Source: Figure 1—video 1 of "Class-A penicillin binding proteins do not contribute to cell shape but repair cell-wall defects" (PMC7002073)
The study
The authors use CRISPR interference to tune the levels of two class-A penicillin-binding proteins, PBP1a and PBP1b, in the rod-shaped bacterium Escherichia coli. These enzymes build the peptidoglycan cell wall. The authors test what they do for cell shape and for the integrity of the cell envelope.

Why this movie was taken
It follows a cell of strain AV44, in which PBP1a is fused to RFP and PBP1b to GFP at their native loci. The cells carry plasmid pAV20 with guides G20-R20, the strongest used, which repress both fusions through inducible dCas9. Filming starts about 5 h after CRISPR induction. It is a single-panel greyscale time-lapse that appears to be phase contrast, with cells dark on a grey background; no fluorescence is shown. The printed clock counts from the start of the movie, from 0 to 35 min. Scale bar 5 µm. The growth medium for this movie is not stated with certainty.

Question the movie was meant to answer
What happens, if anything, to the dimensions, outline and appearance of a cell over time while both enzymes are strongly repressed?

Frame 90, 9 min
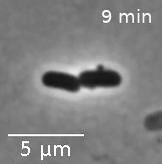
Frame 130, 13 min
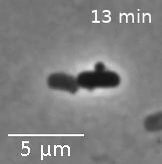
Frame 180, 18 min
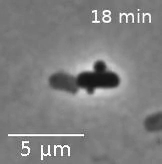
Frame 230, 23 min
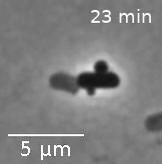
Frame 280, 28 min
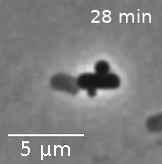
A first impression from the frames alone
Rod elongation stalls as the first bleb grows, and the bleb gains volume at a nearly constant rate. Seen: both daughters lengthen steadily for about 5 min. The longer daughter's rod then holds near 2.7 µm from about 9 min while its bleb widens through roughly 0.4, 0.6, 0.75, 0.85 and 0.9 µm at 9, 13, 18, 23 and 28 min. Treated as a sphere, the bleb gains about 0.02 µm³ per min until 23 min, then about half that. This is similar to the volume elongation had been adding to this daughter. Inference: a pressure-driven hernia might be expected to accelerate as it widens, or to jump. A steady rate suggests that biosynthesis, water and solute uptake, or membrane supply limits it. Volume growth may continue while wall growth stops, either because wall stress has dropped or because a wall-damage response slows insertion by the Rod complex. The stall affects the whole rod although the visible defects are local, which the background does not explain.

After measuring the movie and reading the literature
Rod growth stalls as wall bleb appears
In one wall-damaged E. coli cell, lengthening falls more than tenfold within about a minute of a side blister appearing and the blister then swells at a fairly steady rate for some 20 minutes, but its sister, with no distinct blister, also slows, so the cause is unknown.

What cannot be settled comes first. This strain has one movie and one distinctly blebbing cell, so whether the bleb causes the stall is untested, and the only internal comparison, the sister, goes partly against it.

The longer daughter first adds 0.044 µm per minute, about 1.8% per minute. At 5.3 minutes the slope falls to 0.003 (95% 4.7-5.6). Sharpness and halo do not change, and the pair's overall length bends at the same minute at three thresholds, so this is not optical. The outline at the bleb site first rises at 5-6 minutes. With one image per minute, order is unknown.

The bleb swells until lysis between the 30- and 31-minute images, without running away. From about 15 minutes its volume rises at roughly 0.014-0.02 µm³ per minute; faster early values depend on the threshold, and the slowing reported after 23 minutes is absent. A power law fits as well as or better than a constant volume rate. Rod volume stays within a few per cent, so the rod is not visibly emptying into the bleb.

Several results weaken the first reader's account. Before the stall the rod added 0.028 µm³ per minute; in the next six minutes rod and bleb together added 0.007-0.012, later 0.018-0.024 with the second bleb. Growth was not simply rerouted. The sister, without a distinct bleb, slowed from 0.029 to 0.011 µm per minute at about 3.6 minutes (95% 2.2-4.8). Her lower outline near the septum then shifts outward by about 0.08 µm from 6 minutes, perhaps a small lesion, perhaps bending. In the D-cycloserine movie, 0 of 8 inspected objects show a slow dark bleb with a stall; 3 of 11 slow strongly before length loss, 4 moderately and 4 not at all. Two of the slow ones had no visible bleb at that time.

Loss of wall insertion alone is a poor explanation, because E. coli keeps elongating when insertion stops. Envelope failure or a decline shared by the daughters remains; I cannot separate them.

The source paper shows this pair (Figure 1E) and mentions bulges just before lysis. Its 13 length traces mostly rise straight to lysis; by eye 2 flatten, and bulges are not marked. Bulging then swelling is known from beta-lactam work, with bulge growth ten or more times faster. Two likely precedents could not be opened. The stall is real in one cell; its meaning is open. Marking bulge onset on those 13 cells would be the quickest test.

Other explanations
1) Shared decline of both daughters (depletion, pad, illumination), bleb in parallel. For: the sister slows with break 3.6 min, 95% 2.2-4.8; D-cycloserine objects A and B plateau without a visible bleb. Against: the sister's slowing is milder, and she may have a small lesion of her own. 0.45.
2) Focus, drift or threshold artefact. For: settling in the first minutes. Against: sharpness and halo flat, break unchanged from minute 1 and at three thresholds. Below 0.05 for the stall; the early decline in bleb rate is partly a threshold effect.
3) Bleb size set by slow enlargement of the wall hole, as in the published lysis model. For: near-spherical bleb, slow growth. Against: nothing decisive; the neck is not resolved, so untested. It does not by itself explain the rod stall. 0.4, compatible with 1 and with the best explanation.
4) The rod empties into the bleb. Against: rod volume about 1.39-1.49 µm³ from 11 to 27 min while the bleb gains about 0.3 µm³. Below 0.1.
5) Arrest of Rod-complex insertion alone. Against: E. coli keeps elongating nearly unperturbed after insertion stops (source paper). 0.1.

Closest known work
Nearest: PMC8372035 (passages read). Cephalexin-treated E. coli bulge in seconds, swell over minutes, then lyse; swelling is put down to growing wall defects. Same: spherical bulge that swells before lysis. Differs: bulge radius there grows about 0.3 µm/min, against about 0.007-0.03 µm/min here; no rod-length stall in the passages read. What is left as new: the coincidence, in one cell, of rod stall with bleb onset, and a slow near-steady volume curve under PBP1ab depletion.
PMC10350831 (passages read): after wall insertion is arrested, E. coli surface and mass growth continue nearly unperturbed to sudden lysis; V. cholerae slows mildly before bulging. Same: growth without normal wall synthesis. Differs: no bleb-time stall in those passages.
PMC12081710 (passages read): saccharin-induced bulges 'continue to grow' before lysis; no size curve or stall in those passages.
PMC9111525: opened, no match to the words searched. PMC9437589 and PMC7991099: search openings only, leads.
Not available: Yao et al. 2012 and Wong and Amir 2019; either may already hold this measurement.

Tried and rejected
Automatic axis fit tilted by large blebs (a first refit crashed): refitted from the rod ends, frames 28-30 not used for the rod. Bleb-volume integral depends on that axis, so circle fits were used for bleb 1; bleb 2 is a rough integral only. Halving after 23 min: rejected. Exponential growth: rejected (fit error 0.042-0.047 µm, against 0.006-0.017 for constant volume rate and 0.021-0.027 for constant area rate); a power law with exponent 0.23-0.32 fits best or ties, so 'constant volume rate' is not unique. One-for-one transfer of growth to the bleb: rejected for 5-11 min. Neck width: unresolved. My earlier count of 9 inspected D-cycloserine cells was wrong: the crop for C missed the cell, leaving 8. Two of the low late slopes (A, B) come without a bleb at that time; H shows a pale bleb only at collapse, and its late window includes the start of shrinkage, as does E's. Object I, a pair swinging apart, has no usable whole-pair elongation slope and was left out of the 11.

